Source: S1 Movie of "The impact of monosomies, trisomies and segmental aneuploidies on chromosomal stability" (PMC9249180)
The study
The authors make clones of human RPE-1 cells (hTERT-immortalized retinal pigment epithelium, p53 knocked down by shRNA) that have gained or lost whole chromosomes or parts of chromosomes, and test how these different karyotypes relate to growth and to chromosome segregation in mitosis.

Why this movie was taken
It is an example from the live imaging used to score how cells in the parental line, euploid control clones and aneuploid clones divide. The text does not say which line or clone this cell comes from. Single grey-scale panel; the signal is DNA, most likely the live dye SiR-DNA given in the methods (H2B-Dendra2 cells are also mentioned, so this is not certain). Widefield DeltaVision microscope, 20x lens, 37 °C. The methods give one image every 5 min; the movie has 15 frames, with no printed clock. No scale bar is visible and the scale is not given.

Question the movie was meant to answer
How is the DNA of the dividing cell distributed during mitosis, and is the segregation normal or not?

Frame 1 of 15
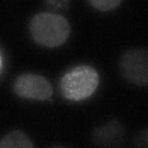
These are human RPE-1 epithelial cells with p53 knocked down, seen only through their DNA, so spindle, kinetochores, membrane and nuclear envelope must be inferred. In a normal division, condensin and mitotic kinases compact the replicated chromosomes, the envelope breaks down, and spindle microtubules capture each sister pair by its kinetochores. The spindle checkpoint holds off anaphase until kinetochores are attached, but it can miss a kinetochore pulled from both poles (merotelic attachment), which can leave a chromatid lagging. With p53 depleted, daughters that inherit the wrong chromosomes are less likely to arrest, which helps aneuploid clones survive. The experiment asks whether this cell, whose karyotype we are not told, shares its DNA equally.

The central cell appears to be in prophase. Its chromatin is brighter than its neighbours' and broken into fine grains and short threads, as expected when chromosomes begin to condense; a replicated G2 genome and a better focal position could add to the brightness. The DNA still fills a smooth oval, so the envelope is probably intact and the spindle has not yet reached the chromosomes. The surrounding nuclei are dimmer and more even, consistent with interphase, though several are out of focus. Nothing yet predicts whether segregation will be faithful.

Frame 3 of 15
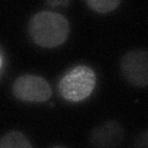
The central cell is still in prophase about ten minutes on (at the stated 5 min interval), and its chromosomes are condensing gradually inside what is probably still an intact nucleus. The chromatin grains and short threads stand out slightly more from the gaps between them, with a few compact clumps. This fits condensin, under rising Cdk1 activity, folding each replicated chromosome into a denser fibre, though the gain is small and a slight focus change could contribute. The clumps also shift between frames, so they cannot be followed as individual chromosomes.

The DNA keeps a smooth oval boundary, which argues that the spindle has not yet captured the chromosomes. This slow pace suggests the cell has not passed the abrupt step of envelope breakdown.

A faint speck of signal persists beside the neighbouring interphase nucleus. It could be a micronucleus from an earlier missegregation, but it is too dim to separate from debris.

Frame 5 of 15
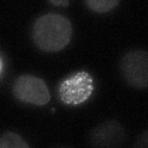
The central cell has reached late prophase, and its chromosomes are now compacting much faster than before. The chromatin first resolves into coarse threads, then into dense beads and short rods with darker nucleoplasm between them. Its signal brightens as the DNA mass shrinks slightly, consistent with condensin packing the same DNA more tightly. Many beads line the rim, as expected if condensing chromosomes still lie against the nuclear envelope.

The nucleus also develops a shallow dent on one side, with the brightest chromatin crowded beside it. In other human cells, dynein on the envelope pulls along centrosomal microtubules and folds the nucleus inward near a centrosome shortly before envelope breakdown. That may be happening here, but neither microtubules nor centrosomes are labelled, and simple nuclear deformation is possible.

The chromosomes remain in a compact oval, so the envelope is probably largely intact, although a local breach would be invisible. With no alignment yet, segregation fidelity cannot be judged.

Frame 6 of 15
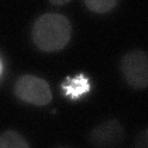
The cell has entered prometaphase: within one 5 min interval its nuclear envelope has almost certainly broken down, letting spindle microtubules reach the chromosomes. The smooth oval gives way to a smaller, jagged mass with short projections, probably chromosome arms no longer confined by the envelope. Condensation and the gathering of chromosomes, perhaps helped by cell rounding, pack more DNA into each spot. The neighbouring nuclei keep their brightness, so the jump belongs to this cell, though saturation hides individual chromosomes.

The chromosomes form a rough, incomplete ring around a dimmer centre. In other RPE-1 work, early prometaphase chromosomes encircle the nascent spindle, which helps both poles reach the kinetochores. That is a likely explanation here, and the gap lies on the formerly dented side, consistent with a centrosome there, but the spindle is unlabelled.

A fainter clump near that gap may be a chromosome not yet gathered in, or simply out of focus. Unaligned chromosomes are normal at this stage and do not yet indicate missegregation.

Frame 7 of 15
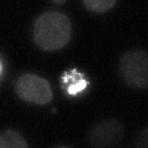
The cell is in mid-prometaphase, and its chromosomes have sorted into two populations. Many have congressed within about five minutes into a dense, straight-edged bar, probably a forming metaphase plate where sister kinetochores attach to opposite poles. That rapid gathering implies a working bipolar spindle, though the spindle is unlabelled.

A sizeable group remains off the plate, as separate clumps and short arms loosely ringing a dimmer space on one side only. They lie on the side of the earlier gap and faint clump, which makes a real unaligned chromosome there more likely than mere blur. They may surround one spindle pole, held by dynein or by attachments to that pole alone; in other human cells, CENP-E then helps carry such chromosomes to the equator. A tilted spindle or a poorly formed second pole could also give this lopsided pattern.

Anaphase is unlikely, because the two groups are so unequal. Unattached kinetochores among the stragglers should keep the checkpoint active. The envelope broke down only 5 to 10 minutes ago, so this is alignment still in progress, not yet a delay or a missegregation.

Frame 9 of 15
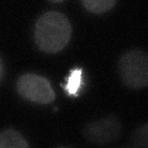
The cell has gathered most of its chromosomes into a metaphase-like plate, which weakens the earlier idea of a poorly formed second pole. Nearly all of the large off-plate group joins the dense mass within the first five minutes, and the plate then changes little. Kinetochore motors and growing and shrinking microtubules probably drove this congression, with Aurora B releasing faulty attachments so they could be remade.

The plate also lies at a steeper angle than the first bar. Cortical dynein may have turned the spindle, but incoming chromosomes reshaping the plate could look similar.

Alignment is probably not complete. Small clumps persist on the side the stragglers came from, and one faint knob still projects there. It could be a late chromosome or just a protruding arm; an unattached kinetochore there would hold the checkpoint on. The single mass shows no sign of sister separation, and saturation hides its interior, so merotelic attachments cannot be excluded.

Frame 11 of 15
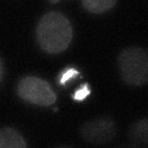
The cell has entered anaphase: between one image and the next, its single plate split into two sister sets that now stand well apart. The checkpoint has presumably been satisfied, letting APC/C trigger separase to cut the cohesin holding sisters together. Shortening kinetochore fibres and an elongating spindle then probably drew the sets poleward, with some arms trailing toward the midzone. Anaphase began about 20 to 25 minutes after the first prometaphase image; control RPE-1 cells take about 30 minutes from rounding to division [PMC4946878], so the late chromosomes caused no long arrest.

Just before the split, the plate had swung back by about 25°, toward the tilt of the first bar, and the sets now separate nearly at right angles to that bar. The steeper plate was therefore a passing state: the spindle may have rocked, or incoming chromosomes briefly reshaped the plate. The side knob was gone, though a thin projection stuck out from one plate end.

Segregation looks largely bipolar, without an obvious thick bridge. However, a faint but distinct speck lies between the sets near one edge, just beyond the curled end of the nearer set: possibly a lagging chromatid, an acentric fragment or a trailing arm tip. It is dim for an average chromatid, at under 1% of one set's signal, although defocus could dim it. It lies at the opposite end from the projection, so no link is evident. Saturation and tilt prevent comparing the sets' DNA content.

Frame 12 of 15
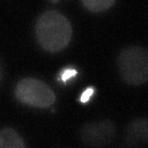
The cell has moved into late anaphase, or perhaps early telophase, carrying its two chromatid sets nearly a third farther apart in one interval. Spindle elongation, with antiparallel midzone microtubules sliding and cortical dynein pulling the poles, probably supplies most of this separation, although poles and furrow are unlabelled. One set accounts for most of the movement. It has also drawn in its trailing arms and become a smooth, compact rod. Arms shorten and compact in late anaphase in some other mammalian cells, but in RPE-1 electron microscopy total chromosome volume already rises then [PMC11346515], so the rod more likely shows its arms clustering, perhaps seen edge-on, than denser packing.

The other set stays ragged, with a short spike pointing partly toward the midzone, probably a late arm, and haze suggesting tilt or defocus. The midzone speck is gone and the space between the sets is clear, which weakens the case for a persistent lagging chromatid; it may have rejoined a set or left focus. In unperturbed RPE-1 cells about 93% of lagging kinetochores are corrected in early anaphase, with the help of Aurora B [PMC8629432]. A new small speck touches the ragged set at the same end as the spike, opposite the end where the midzone speck lay. It could be an arm tip, a peripheral chromosome or a fragment, and so a possible micronucleus, but its origin is unclear.

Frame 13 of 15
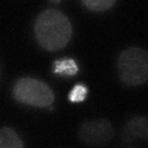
The cell has reached telophase, and its two chromatid sets are turning into daughter nuclei. Both sets lose their solid, saturated look in one interval, swell by about a quarter in area, and show coarse strands with dimmer gaps. The same DNA is probably spreading as phosphatases reverse Cdk1's mitotic phosphorylation, condensin activity falls and the re-forming envelope resumes import, though a set turning its flat face toward the viewer would also look broader and dimmer.

The sets stay about equally far apart, suggesting that spindle elongation has largely ended, while the line joining them swings round by about 20°, perhaps as the daughters move or respread during cytokinesis, which is not visible.

The formerly ragged daughter is larger, dimmer and angular, and its sister rounder and brighter. Their total signals nevertheless agree within about 10%, so the contrast probably reflects earlier decondensation, flattening or tilt rather than a gross difference in DNA. No bridge joins them. The spike and peripheral speck are gone, probably drawn in or out of focus, weakening the micronucleus idea. Gross segregation looks normal, but a one-chromosome error, a few percent of the DNA or less, cannot be excluded.

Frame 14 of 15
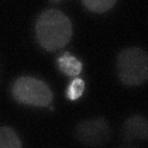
The two daughters are rebuilding interphase-like nuclei, their chromatin loosening further behind smoother, rounded outlines. Both dim while their footprints widen by roughly 10 to 25%, and each nucleus keeps nearly the same total signal, so the same DNA is spreading over a wider nucleus. The formerly angular daughter becomes oval, as expected if a re-formed envelope now shapes it. Its sister lengthens and shows a dim interior with a dense strip along one side; this may be a tilted, cupped telophase nucleus or the start of nucleolar space, and it still looks more condensed.

The nuclei also move slightly closer and nearly touch, confirming that spindle elongation is over. Daughters often respread and drift together after furrowing, but the cell edges are unseen. No clear bridge joins them, although the narrow gap could hide a thin one.

A small, faint bud now projects from the dimmer daughter's side away from its sister. It may be a nuclear bleb or micronucleus holding a stray chromosome or fragment, or merely out-of-focus chromatin. This revives the micronucleus question, but it cannot be traced to the earlier specks.

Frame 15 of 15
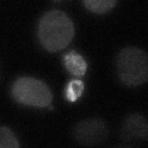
The daughters continue returning to interphase about 20 minutes after the first anaphase image, with their chromatin still loosening. The dimmer daughter fades slightly and its coarse clumps give way to a finer, more even texture, as expected when mitotic chromosomes relax and the nucleus swells, though it is still brighter and smaller than its interphase neighbours.

Its sister lags in appearance: the dim interior sharpens into a wedge between a dense strip and a thinner rim. Because this space persists, it is probably a real DNA-poor region, either the hollow of a cupped or ring-shaped telophase nucleus or a forming nucleolus. Sisters usually decondense together, so a different tilt may explain much of the contrast.

The faint bud shrinks to a low, blurred point, favouring a transient bleb or defocused chromatin over a separate micronucleus. No clear bridge spans the narrow gap. Segregation therefore looks grossly normal, with roughly equal DNA signal in the two nuclei, but DNA staining alone cannot exclude loss or gain of one chromosome.

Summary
This RPE-1 cell condenses its replicated chromosomes, attaches them to a spindle, and separates the sisters once the checkpoint is presumably satisfied. Times assume 5 min per frame; only DNA is visible, so the machinery is inferred. From 0 to 20 min the chromatin condensed within a smooth oval nucleus, slowly at first and then quickly, probably through condensin and Cdk1. Between 20 and 25 min the outline became jagged, implying envelope breakdown. By 30 min many chromosomes had formed a bar, while a sizeable group remained on one side. Most had joined the plate by 35 to 40 min. The plate tilted about 40° away from the first bar and by 45 min had swung about 25° back, through spindle rocking or reshaping by late arrivals. Between 45 and 50 min the sisters separated, about 20 to 30 min after envelope breakdown, consistent with separase cutting cohesin. The sets moved nearly a third farther apart by 55 min. From 60 to 70 min they decondensed into two neighbouring nuclei, consistent with Cdk1 reversal and envelope re-formation. Cytokinesis cannot be seen.

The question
The movie answers this partly. The DNA goes to two poles in two large sets, and segregation looks grossly normal. Frame 9 shows most chromosomes on one plate, with a faint knob off it; frame 11 shows the sister sets apart; frames 13 and 15 show two daughter nuclei without an obvious bridge or clear separate micronucleus. In frame 13, where saturation has almost gone, the daughters' total signals agree within about 10%. The tapered, drawn-out daughters of the study's chromatin-bridge example and the three chromatid masses of its multipolar example are both absent. Frame 7 shows incomplete alignment soon after envelope breakdown, largely completed before anaphase; control RPE-1 cells take about 30 min from rounding to division [PMC4946878], so there is no sign of a long delay. The main doubt is a distinct midzone speck in frame 11, gone in frame 12; most lagging kinetochores in RPE-1 cells are corrected in early anaphase [PMC8629432]. A faint bud in frame 14 is reduced in frame 15. A brief lagging chromatid or a one-chromosome error therefore cannot be excluded. With its karyotype unknown, this cell cannot link aneuploidy to segregation.

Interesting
First, the nucleus dented before envelope breakdown, the prometaphase gap and unaligned chromosomes then lay on that side, and one sister set later moved off toward it. One centrosome may have pressed in there and captured nearby chromosomes at its pole. I have low to moderate confidence; labelling centrosomes, microtubules and CENP-E, with dynein or CENP-E inhibition, would test it.

Second, one daughter kept a DNA-poor wedge while its sister became evenly textured. The wedge may be the hollow of a cupped telophase nucleus, a forming nucleolus, or a difference in tilt. The contrast is clear in frame 15, but its cause is uncertain. Three-dimensional imaging with lamin and nucleolar markers, over a longer time, would separate these.

Third, a faint speck stayed near the same end of the neighbouring interphase nucleus for much of the movie, which favours a real object over noise. It could be a micronucleus, and so an earlier missegregation in this population, or debris. My confidence is low; lamin, centromere and γH2AX staining would identify it and any DNA damage.

